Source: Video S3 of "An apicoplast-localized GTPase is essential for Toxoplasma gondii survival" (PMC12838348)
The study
The authors delete TgBipA, the parasite homologue of the bacterial GTPase BipA, using a rapamycin-inducible DiCre system, and test what this does to the apicoplast, a four-membraned non-photosynthetic plastid, and to proteins trafficked to it.

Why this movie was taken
It is one of three live recordings (untreated control, 72 h and 96 h after rapamycin); this is the 96 h knockout. Parasites growing inside human foreskin fibroblasts express APT1-emFP, an apicoplast membrane marker, and transiently FNR-RFP, an apicoplast lumen marker. The colours are not stated for the movie; APT1-emFP is presumably green and FNR-RFP magenta. One panel, widefield fluorescence, a single Z-slice, 3.3 frames per second; time-lapses were bleach-corrected. There are 100 frames; the printed clock runs from 0 to 34 s (the caption says 30 s). The white bar is presumably a scale bar, length not given; the white box is unexplained. Parasite outlines are not marked.

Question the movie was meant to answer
How are the membrane and lumen markers distributed in living parasites at this time after TgBipA deletion, and do they coincide?

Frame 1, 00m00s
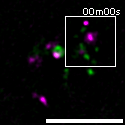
Toxoplasma parasites growing inside a fibroblast normally keep one apicoplast each, a plastid bounded by four membranes that makes isoprenoid precursors and fatty acids. Most of its proteins are encoded in the nucleus. From other work, FNR enters the ER through a bipartite leader and is then imported across the plastid membranes into the lumen, while APT1, a phosphate-carbon transporter, reaches the membranes probably by vesicles. In a healthy organelle the two reporters should therefore sit together as one compact body per parasite. Bacterial BipA is a ribosome-associated GTPase, so losing TgBipA might impair plastid translation or maintenance; the movie asks where the two cargoes are 96 h after deletion.

Here they are largely apart. Assuming the presumed channel assignment, APT1 lies in several scattered puncta with little FNR, while FNR forms separate compact spots, some with a weak halo. The exception is one larger body where APT1 forms a partial ring and FNR packs against one side, overlapping it there. It is about the size of an apicoplast in the untreated recording, so it could be a remnant apicoplast, though a vesicle or vacuole beside lumen material is possible. The dispersed APT1 suggests vesicles without a plastid to fuse with; in other work, vesicles carrying other apicoplast membrane proteins persist after plastid loss (PMC4219833). A single slice, unmarked parasite outlines and transient FNR expression leave organelle loss per cell unproven.

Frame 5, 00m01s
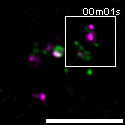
The dispersed APT1 behaves as mobile cargo, while the larger APT1/FNR body stays nearly anchored. In about a second, the APT1 structures between the FNR bodies rearrange from scattered puncta into a row of blurred, partly joined patches, whereas the brightest APT1 punctum hardly moves. Faint FNR lies among these patches and overlaps one briefly. Such fast remodelling suits small vesicles or flexible tubules jostling in the cytoplasm better than parts of one rigid plastid, though a single slice cannot tell fusion from lining up or drifting into focus.

The compact FNR spot wavers, then jumps about its own diameter toward the larger FNR body in the last frame step. An APT1 punctum comes alongside early and stays beside it, so the two may be tethered, but they remain side by side. Diffusion or myosin F-driven transport, which moves vesicles in Toxoplasma in other work, could each explain this. In the larger body FNR keeps to one side of the APT1 rim, making chance overlap less likely.

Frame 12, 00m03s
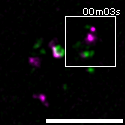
The larger APT1/FNR body gains FNR along its rim, apparently from a neighbouring FNR patch. The patch first condenses beside the body, then reaches the APT1 rim within about a second. As it does so, the body's FNR rises by about a quarter, and by 3 s the new signal is continuous with the FNR already there, forming a crescent that partly overlaps APT1. A faint FNR tail stays outside, so not everything merged. This could be docking or fusion, or one flexible FNR compartment sliding around the body; a single slice cannot decide.

APT1 now encloses a dimmer centre, and FNR follows the edge instead of filling it. A vesicle or vacuole pressed against FNR-containing material would look like this. A remnant apicoplast remains possible, because most of the body's FNR overlaps APT1, and in the untreated recording FNR also sits off-centre within APT1.

Elsewhere, the APT1 cluster keeps reshuffling, with faint FNR at its edge. The gap between the two compact FNR bodies narrows, widens and narrows again, so the earlier jump looks more like confined jostling or loose tethering than sustained directed transport.

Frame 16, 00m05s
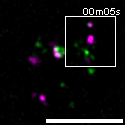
The small compact FNR body breaks away from its larger FNR neighbour, so they are not held at a fixed spacing. It makes one quick step of about its own diameter, then slows, ending with a clear gap between them. A transient run along a track or release from a tether would fit, but so would confined diffusion. The adjacent APT1 punctum first falls behind, correcting the idea that it stays alongside. It then disappears as a separate spot while APT1 appears on the FNR body's edge and increasingly overlaps it. This could be docking or fusion, but another APT1 vesicle may have come into focus, or the two may simply overlap within the slice's depth.

In the APT1 cluster, faint FNR leaves the brightest punctum's side within about a second, so that contact was brief. The large APT1/FNR body persists, but its FNR crescent gathers into two lumps and its dim centre becomes less distinct. The FNR tail remains outside, so complete fusion is still unsupported.

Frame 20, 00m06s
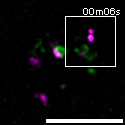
The small compact FNR body returns to its larger neighbour, approaching over about a second until their edges nearly touch but both remain distinct. Separation followed by return favours confined motion or an elastic tether over sustained one-way transport. The APT1 on the small body's edge is gone within one frame step, so the earlier possible docking or fusion now looks more like a brief contact or overlap. APT1 then appears in the gap and finally overlaps the larger FNR body's edge; one vesicle may be moving between them, but its identity cannot be followed securely.

The brightest punctum within the APT1 cluster spreads out, and the cluster ends as a small loop beside a curved band, with faint FNR next to them. Flexible tubules or vesicles passing through the slice could produce this, although defocus can also make a punctum look ring-like. The isolated APT1 punctum outside the cluster, bright until now, also dims and loses its sharp outline while holding its place, probably by leaving focus or unfolding.

In the large APT1/FNR body, the two FNR lumps rejoin into a band facing the APT1 cap. This points to a deformable FNR domain that stays on its own side while partly overlapping APT1.

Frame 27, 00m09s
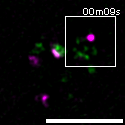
The small FNR body makes another excursion and then can no longer be resolved from its larger neighbour. It draws away over about a second to its widest gap in this interval, returns within about two frame steps, joins the larger body by a narrow neck, and ends inside a single, rounder FNR body. Fusion of two FNR-containing compartments is possible, but one lying above the other or leaving the focal slice would look the same, and the larger body is bright enough to saturate and hide a partner. Only a later reappearance, or a lasting absence, can help decide. The out-and-back motion supports confinement or an elastic tether. APT1 leaves the larger body's edge within one frame step, so that overlap was no stable docking.

The APT1 loop opens into changing branches and then separate patches, so it was no lasting ring-shaped compartment. In the large APT1/FNR body, FNR straightens into a bar along one side of the APT1 domain, with partial overlap. Its outside FNR tail fades, but without a visible transfer this may be focus rather than uptake.

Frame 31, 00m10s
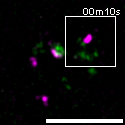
The merged FNR body stretches within one or two frame steps into an oval, briefly with a shallow waist, and stays elongated. The waist makes two overlapping or tethered bodies somewhat more likely than complete fusion, but one deformable compartment could do the same and the two never separate. A short APT1 strand gathers beside its nearer end and touches it for the last two frame steps without spreading around it, so contact does not yet mean that the two cargoes share a compartment.

The other APT1 patches briefly line up as a band, then break into lumps, consistent with mobile vesicles or flexible tubules. In the large APT1/FNR body, FNR still lines one side, but its overlap with APT1 extends farther along the rim by 10 s, probably through sliding or tilting of the FNR domain. Its outside FNR tail is visible again and ends as a small separate spot, so its earlier fading was probably loss of focus, not uptake.

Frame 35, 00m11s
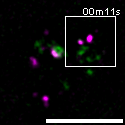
The small FNR body separates again from its larger neighbour, so the single body at 9 s was more probably two overlapping or touching compartments than a completed fusion. A waist deepens into a narrow neck, then a faint bridge, and by 11 s a clear gap remains. This takes about a second while the larger body barely shifts. Rapid fusion followed by fission could look similar, but repeated close contact under confinement or an elastic tether is simpler.

APT1 overlaps the small body's leading tip early, becomes less distinct there, then marks its outer edge at 11 s. A vesicle may be travelling with it or meeting it repeatedly; continuous attachment is not shown. Nearby APT1 briefly forms a connected arc before breaking into patches.

In the large body, the FNR bar contracts into a compact patch still beside APT1, which again surrounds a dim centre. The outside FNR tail briefly connects with the bar, then a separate spot remains outside, so the contact did not bring full incorporation.

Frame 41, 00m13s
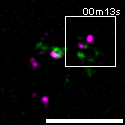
The small FNR body stays apart from its larger neighbour throughout and drifts slowly farther off, while the larger body holds its place. This supports loose confinement without a fixed attachment. The APT1 on its outer edge is left behind as the FNR body moves inward, then fades, which weakens the idea that the two travelled together.

A different APT1 spot emerges as the nearby branching patch breaks up. By 12 s it lies beside the small FNR body and remains there for about a second, overlapping its edge once but still distinct at 13 s. This is repeated contact without visible cargo mixing; tethering or simple crowding could explain it.

In the large APT1/FNR body, the FNR patch lengthens along the APT1 and then rounds up at one end, leaving a faint rim where both markers overlap. Its FNR domain is therefore deformable, with no net uptake shown, and the outside FNR spot persists. A distant APT1 patch briefly condenses, shifts about its own width in one frame step, then blurs, probably leaving focus.

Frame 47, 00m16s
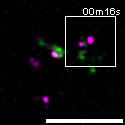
The APT1 spot beside the small FNR body leaves it, so stable tethering now looks less likely than passing contact. Over about a second APT1 stretches into a short strand between the FNR bodies, then appears at the larger one's edge, and by 16 s faint APT1 lies beside the small body again. One vesicle could be moving between them, but different vesicles crossing the slice would look similar. The small FNR body rounds up, moves slightly toward its larger neighbour, then drifts away and swings back without merging, again favouring loose confinement.

The brightest patch in the APT1 cluster condenses, then opens into a short forked patch, as a flexible tubule or vesicle group might. Faint FNR overlaps it only at 16 s, too briefly to show a shared compartment. The isolated APT1 punctum outside the cluster, diffuse at the start of this interval, sharpens again almost in place, by returning to focus or by clustering.

The large APT1/FNR body keeps its polarity: FNR stays compact on one side, with partial overlap along the dim-centred APT1 rim. This lasting association contrasts with the brief contacts elsewhere, but still shows no filling of the centre by FNR.

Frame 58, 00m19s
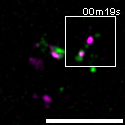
The small FNR body shuttles between its larger neighbour and the APT1 patch on its other side, so it is not tied to one partner. It swings up beside the larger body by 17–18 s, with APT1 bridging the narrow gap, then retreats. By 19 s it is no longer separate, and a bright FNR spot overlaps the edge of the APT1 patch about two body diameters from where it was. A rapid hop there is likely, perhaps by vesicle transport or release from a tether, but faint FNR was already at that patch for most of the interval and could have sharpened into focus instead. This recurrence corrects the view that FNR met that patch only briefly at 16 s; shared membrane remains unproven.

Late in the interval an APT1 punctum condenses in open cytoplasm and moves about two diameters in one direction over two frame steps. It can be followed from frame to frame, so one vesicle making a short directed run is likelier than two crossing the slice. In other work most APT1 vesicles move diffusively and a minority make such runs, which need actin and myosin F more often than not (PMC10653800).

In the large body, APT1 opens into a ring and closes to a bar, while FNR stays on its side, again rejoined by its tail.

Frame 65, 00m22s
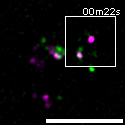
The small FNR body now stays with the APT1 patch for the whole interval, its longest clear association so far. No separate small body reappears beside the larger FNR neighbour, so relocation at 19 s looks likelier than a second body coming into focus. APT1 overlaps it strongly on arrival, shifts mainly to its far side and curves around it at about 21 s, then overlaps it strongly again as the surrounding APT1 thins. The contact therefore persists while its geometry changes. A flexible APT1 membrane or vesicle cluster may be docking on it, but overlap in depth cannot be excluded, and shared membrane remains unproven. APT1 also gathers over the larger FNR body's edge from about 20 s; it is clearest for a second or so, then weakens without clearing completely.

In the large APT1/FNR body, FNR stretches along the rim, then resolves into a compact, APT1-overlapping spot and a dimmer lobe outside, so its segregation is incomplete and changing.

The APT1 punctum in open cytoplasm persists but its run slows: it moves another one or two diameters over about two seconds, then pauses beside another FNR cluster without contact.

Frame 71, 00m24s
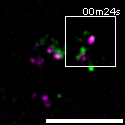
The small FNR body keeps its APT1 partner for most of the interval, while APT1 rearranges around it too quickly for a fixed coat. The strong overlap at 22 s becomes an APT1 crescent on one side within a frame step. APT1 then gathers into a punctum above, and by 24 s patches flank the FNR on opposite sides. Yet APT1 remains several times more concentrated at the FNR body than in the cytoplasm around it until the last frame step. A mobile tubule or vesicle cluster that stays in contact while changing shape fits this; neither completed docking nor mere chance encounters is shown.

In the last frame step the compact FNR signal drops sharply, leaving a dim spot to one side and faint FNR along an APT1 strand between the patches. Fast movement or loss of focus is likelier than breakup, which a single frame cannot establish.

In the large APT1/FNR body, FNR lengthens along the rim and contracts again, while its outer lobe sharpens into a distinct spot, again without net uptake. The larger FNR neighbour stays in place, with an APT1 spot overlapping its edge near the end. The open-cytoplasm APT1 punctum only jitters by about its own diameter, so mobility differs between compartments.

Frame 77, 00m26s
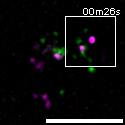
The small FNR body survives the sharp drop at 24 s: it is compact and bright again one frame step later, so that drop was movement or focus, not breakup. It then jumps more than its own diameter into the space between the flanking APT1 patches. By 25 s FNR and APT1 overlap strongly, yet within a frame step they are side by side again, with FNR leading and APT1 trailing. At 26 s APT1 curves along the FNR body and extends a thin tail toward the nearly stationary bright punctum. Their shared displacement favours a mobile FNR vesicle in contact with an APT1 tubule or vesicle chain, perhaps tethered to it. The brief overlap does not establish fusion.

In the large APT1/FNR body, FNR spreads along the rim, then contracts again, while APT1 briefly sends a strand outward, as flexible membrane might. The outside FNR lobe fades into a faint streak. Because the body's own FNR does not clearly increase, this is probably loss of focus or dispersal, not uptake.

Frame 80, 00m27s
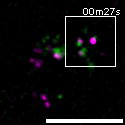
The small FNR body's signal splits in two at the end of this interval, by rapid movement or possibly by division. It first shifts about half its diameter while APT1 spreads into a strand above it, and APT1 then condenses into a punctum beside the still-bright FNR. In the last frame step, one FNR spot becomes two, about two diameters apart and each dimmer, with APT1 touching both. Together they hold about as much FNR as the single body did. Membrane fission sharing the cargo would fit, but one body moving quickly during the exposure would divide its signal in the same way, so only continued separation would support division.

The isolated bright APT1 punctum again loses its compact form within one frame step and leaves a faint streak. It had been diffuse between about 5 and 15 s and then recovered, so loss of focus or reversible unfolding into a tubule is likelier than departure; transfer to the new punctum near FNR cannot be shown.

In the large APT1/FNR body, APT1 gathers into a patch while FNR broadens and contracts on its usual side, preserving their partial segregation. The open-cytoplasm APT1 punctum moves about its own diameter, still separate from FNR.

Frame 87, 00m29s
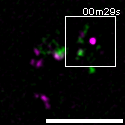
The small FNR body loses much of its visible cargo just after 28 s. First, the two FNR spots at 27 s rejoin as one bright spot within a frame step, so that split was probably fast motion or another overlap, not lasting division. APT1 overlaps this spot strongly for about a second and stretches from it to the APT1 punctum below, as a flexible tubule or tethered vesicle might. Then, within one frame step, the bright body is replaced by dim FNR spots holding about half its signal, and the total keeps falling to the end of the interval. One dim spot moves away along an APT1 strand, and a weaker signal overlaps the lower APT1 patch. The larger FNR neighbour stays as bright, so general fading cannot explain the drop. The body may have left focus, or it may have broken up or shared its cargo; the two FNR positions last several frame steps, which makes sharing more plausible than before but does not prove it.

The isolated APT1 punctum regains its compact form near its old position, making transfer to the FNR-associated punctum unlikely. The open-cytoplasm punctum shifts, then vanishes within a frame step. In the large APT1/FNR body, FNR still lines one side and partly overlaps APT1, with no clear uptake.

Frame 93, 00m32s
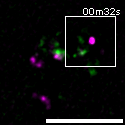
The small FNR body does not regain its compact, bright form; only weak FNR, about a quarter to a third of its earlier signal, remains near the lower APT1 patch. The dim FNR spot on the strand fades within a frame step, and faint FNR then lies between APT1 beads below it. This weak FNR overlaps the lower patch for about a second, appears beside it at about 31.5 s, then overlaps it again by 32 s. It may be the same body out of focus, or cargo left with the APT1 patch after dispersal or fission. Because the weakness lasts about three seconds, it is no momentary motion blur. The changing overlap suits adjoining mobile compartments, perhaps tethered, but cannot show stable cargo mixing.

On the other side of the large APT1/FNR body, another FNR spot first blurs, then condenses. In the last frame step it disappears from its place while a dim FNR body just over a diameter away brightens. A fast hop bringing the two together is likely, but focus change could mimic it.

In the large body, APT1 retracts from a broad, armed patch into a compact domain, and FNR contracts against it. They remain side by side with partial overlap, as flexible membranes that keep distinct domains would.

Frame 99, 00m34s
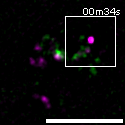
Faint FNR reappears close to the larger FNR neighbour, possibly the small body returning to focus, so its stay beside the lower APT1 patch may have been reversible. APT1 first spreads upward into a broad patch with FNR at its edge. By about 33 s a faint FNR streak reaches toward the neighbour, and at 34 s a dim FNR spot lies near it, still separate and less than half as bright as the small body was before 28 s. Continuous tracking was lost when the body dimmed, so its identity is a guess. Weak FNR also remains along a chain of APT1 beads, so some cargo may have split off or entered another vesicle, though blur or focus could explain it.

Across the large APT1/FNR body, an FNR spot leaves the FNR pair within a frame step and moves roughly two diameters away over the next second or so, supporting brief contact rather than fusion at 32 s. An APT1 arc passes near it without joining.

In the large body, APT1 and FNR remain side by side with partial overlap. Over 34 s the cargoes meet without visibly settling into one compact organelle outside this body, consistent with separate mobile compartments, but this movie alone cannot attribute that to TgBipA loss.

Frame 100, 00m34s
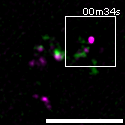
The dim FNR spot stays short of the larger FNR neighbour in this last frame step, so any return of the small body remains incomplete. Its signal is more compact and brighter, though still well below the small body's level before 28 s, with APT1 specks at its edges, while the APT1 beads below join into a short band that still carries faint FNR. The sharper spot probably reflects refocusing or less motion blur, and the band could be a tubule or simply beads lining up. The weak FNR there leaves partial cargo sharing possible but unproven.

Across the large APT1/FNR body, the mobile FNR spot shifts by less than its diameter toward that body, and APT1 now overlaps its outer edge where the arc had only passed nearby. One frame cannot establish docking.

The large body keeps APT1 and FNR side by side with partial overlap. The recording therefore ends with most FNR still apart from APT1 outside that body, and no contact visibly resolved into one compact plastid.

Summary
A healthy Toxoplasma apicoplast holds both cargoes in one organelle: from other work, APT1 reaches its membranes, probably by vesicles, and FNR is imported from the ER into its lumen. The untreated recording fits this, with APT1 surrounding FNR in compact bodies, which also supports the presumed channel assignment. In this 96 h knockout the two lie mostly apart. APT1 occupies puncta and strands that rearrange within a second or so, as flexible tubules or vesicle clusters would. FNR occupies compact bodies of unequal mobility. One small FNR body leaves and rejoins its nearly stationary larger neighbour (5–11 s), then probably relocates to an APT1 patch at 19 s. It stays in contact with APT1, with brief gaps, for about 9 s while the pair shifts by roughly two body diameters. Just after 28 s its FNR halves within a frame step and falls to about a quarter by 30 s; a dim spot near the larger neighbour at 34 s may be the same body. Apparent fusion (9 s) and division (27 s) both reversed, so overlap or brief contact is likelier. The large APT1/FNR body persists throughout, about the size of a control apicoplast, with APT1 sometimes ringing a dim centre and FNR mainly on one side. No contact visibly produced a single plastid.

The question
APT1 and FNR are scattered and mostly do not coincide at this time. About a quarter of the FNR signal lies on APT1, most of it in the large body, where roughly 80% does. In the untreated recording nearly all FNR (95–99%) lies on APT1. At 72 h it all does, although APT1 is already scattered in extra puncta and strands. Together the recordings suggest that APT1 disperses first and FNR separates later, but each is one field, with separately processed brightness. The main exception outside the large body is the small FNR body's contact with APT1 from 19 to 28 s; overlap in one widefield slice could still come from different depths. The movie cannot show whether each parasite lost its apicoplast, since outlines are unmarked and FNR expression is transient.

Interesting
1. In the large body, FNR stays beside the APT1 domain rather than filling it (0, 9, 16 and 34 s). This could be a remnant plastid with failed import, or a vacuole or vesicle pressed against FNR material. FNR also sits off-centre toward a similar side in both control apicoplasts, so part of the polarity may be normal or a small offset between channels. Correlative electron microscopy with a plastid-genome probe, and bead-corrected channels, would test it.

2. The small FNR body roams while its larger neighbour barely moves. The larger one may be anchored, or simply bigger; the difference is clear, its cause unknown. In other work APT1 vesicles mostly diffuse, with a minority of directed runs that fall by about half without actin or myosin F (PMC10653800). Longer three-dimensional tracking with myosin F depletion or actin disruption would test whether FNR bodies follow the same rules.

3. The small FNR body keeps APT1 for about 9 s and then dims abruptly. The two may be tethered carriers that moved together and left focus, or the body may have broken up or shared its cargo with the APT1 patch. Other work finds lumen cargo largely absent from vesicles carrying apicoplast membrane proteins (PMC4219833), so true mixing would be unusual. The association and the dimming are clear, the cause is not. Fast volumetric super-resolution imaging, contact statistics against simulated random motion, and photobleaching for cargo exchange would separate these.

